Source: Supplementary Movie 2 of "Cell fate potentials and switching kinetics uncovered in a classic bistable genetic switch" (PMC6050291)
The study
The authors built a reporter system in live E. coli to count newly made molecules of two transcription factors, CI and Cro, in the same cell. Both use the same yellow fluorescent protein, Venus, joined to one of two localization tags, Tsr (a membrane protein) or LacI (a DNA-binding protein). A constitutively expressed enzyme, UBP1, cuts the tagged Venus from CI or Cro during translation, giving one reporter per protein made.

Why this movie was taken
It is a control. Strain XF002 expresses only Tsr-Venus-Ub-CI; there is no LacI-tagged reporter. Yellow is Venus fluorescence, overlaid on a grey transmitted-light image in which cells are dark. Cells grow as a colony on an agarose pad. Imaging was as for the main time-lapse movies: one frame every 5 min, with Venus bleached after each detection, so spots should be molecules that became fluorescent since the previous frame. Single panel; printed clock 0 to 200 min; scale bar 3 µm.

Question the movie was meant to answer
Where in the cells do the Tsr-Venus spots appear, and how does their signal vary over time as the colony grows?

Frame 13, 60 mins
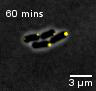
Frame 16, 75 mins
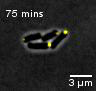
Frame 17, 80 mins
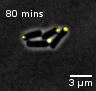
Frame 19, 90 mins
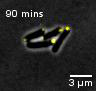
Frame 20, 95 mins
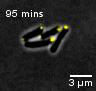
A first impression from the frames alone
Silent poles light up soon after division isolates them from a dominant Tsr-Venus pole. Seen: in the founder's bright lineage a strong spot appears at one just-formed pole at 60 min, one frame after the gap between the cells opens. The other pole from that septum stays dark from 60 to about 110 min while its cell still carries the founder's bright pole, then shows haze at 115 min as its half separates. The free pole of the left outer daughter is dark or barely visible until 195 min, then compact at 200 min, again just after its half pinches off from the bright old pole. Established: Tsr diffuses in the membrane and is captured by receptor clusters at poles. Inference: an established cluster may take nearly all new Tsr-Venus, so a weaker pole only becomes visible once septation removes the competitor. The notes treat these as separate events tied to pole age or bursts. A common release from competition would mean that spot location and detectability depend on division timing. Three events in one lineage are suggestive only, and the pole dark throughout 130-200 min is a counterexample.

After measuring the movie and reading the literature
Do dark cell poles light up after division?
In a growing bacterial colony, one dark cell end began to collect new receptor protein just after division cut it off from a bright end, but only 1 of 5 scored daughters did so promptly, so division is not shown to be the trigger.

The tests this claim needs cannot be run here: there is no septum marker, no division block, and no measure of a daughter's output apart from its spots. The count available goes against it. Of five daughters separated from a bright-pole sibling in Movie 2, one lights its existing dark pole within a frame, one after about 15 min, one after about 40 min with uncertain ownership, and two not convincingly at all. The one daughter testable in another movie stays dark (0 of 1).

The three reported events exist but are not one kind. At 60 min a strong spot replaces faint junction specks (68 and 66, then 1195). That pole was made by the septum itself, so it had no silent past. The daughter's older dark pole, the one that should have been released, read 0-6 through 75 min; later readings there are light from a bright neighbour.

The second is the good case. The lower pole read 0 from 80 to 110 min while the other pole of that cell gave 1100-3000. The cell separated at 110 min; haze appeared at 115 min and a compact spot at 135 min. Lack of protein in the cell cannot explain the silence, so capture at the other pole is a fair inference. The spot was lost at 160-180 min and returned faintly without a division.

The third pole is dark at 185-190 min, after its half-cell has split, and clear only at 200 min, with a weak signal at 180 min before the split.

Two more observations oppose a strict monopoly. The left cell lit both poles together at 85 min in mid-cycle (1405 and 1264). Another pole showed about 200 at 190 min beside a strong partner before separation was clearly complete.

In Movie 4 a daughter of a very bright-pole cell read 0-2 at both poles for about 80 min while its sibling gave 940-2119. That strain can switch CI off, so it limits the rule without refuting it. Movie 1 cannot test it: the far pole is hidden.

The best account, about 70%, is known behaviour. New Tsr diffuses and is mostly captured by an existing cluster; division partitions output; bursts decide when a clusterless daughter becomes visible. Low output in dark daughters is inferred. The source paper does not separate the poles. PMC5957405 already reports bright-pole dominance with the same kind of reporter, and PMC2691949 models competing clusters and stochastic first clusters. Only timing against septum closure would be new, and it rests on one event.

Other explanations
(a) Release from a dominant competitor sets first-spot time, about 15%. For: R2b; its cell was producing plenty before division. Against: only 1 of 5 prompt; Movie 4 daughter dark for about 80 min; L1 lights both poles at once. Low output could excuse the dark daughters.
(b) A septal cluster becomes the pole: the better account of event 1 only. For: specks straddle the junction one frame before the spot. Against: the specks are near detection level.
(c) Pole age alone, about 10%. For: R2b and L1a2 light the older of their two poles. Against: R1 lights its newest pole and not the older one.
(d) Compression or focus, about 5% for the whole set. Chroma blocks (peaks cluster at columns 17, 49, 65) weaken the 115-130 min haze; compact spots at 60, 135-140 and 200 min are too strong for it.

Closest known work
PMC5957405 (opened), nearest: low-level chromosomal Tsr-Venus in E. coli, bleached and followed as new protein appears. Bright old pole recovers first; the dim pole fills from escaping molecules and matures. Same: reporter, bleaching logic, dominance of one pole. Differs: no first-spot timing against septum closure. What is left as new is that timing, and here it rests on one event.
PMC2691949 (opened): PALM and model; clusters compete for receptors, new ones nucleate far from old ones, a daughter without a cluster forms its first stochastically. Differs: Tar, fixed snapshots.
PMC6202326 (searched passages only): diffusion-capture and polar preference over generations; no release after division seen there.
PMC5364426, PMC4632190 (openings only): curvature preference; TlpA in B. subtilis gathers at curved membrane made in division, relevant to event 1.

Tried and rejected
Reading all three events as one kind: rejected, event 1 is a new pole. Treating R1-left signal at 105 and 155-175 min as late onset: rejected, bright L1 pole enters the window. Repeated frames: none, differences 4.5-16. Movie 1 as a counterexample: withdrawn, the far pole is hidden. Tests the claim needs and that were not possible: onset aligned to a septum marker over many lineages, daughter output measured independently, cephalexin, CheA/CheW mutants. No significance test: five hand-scored daughters are too few. A check was an empty run and carries no evidence.

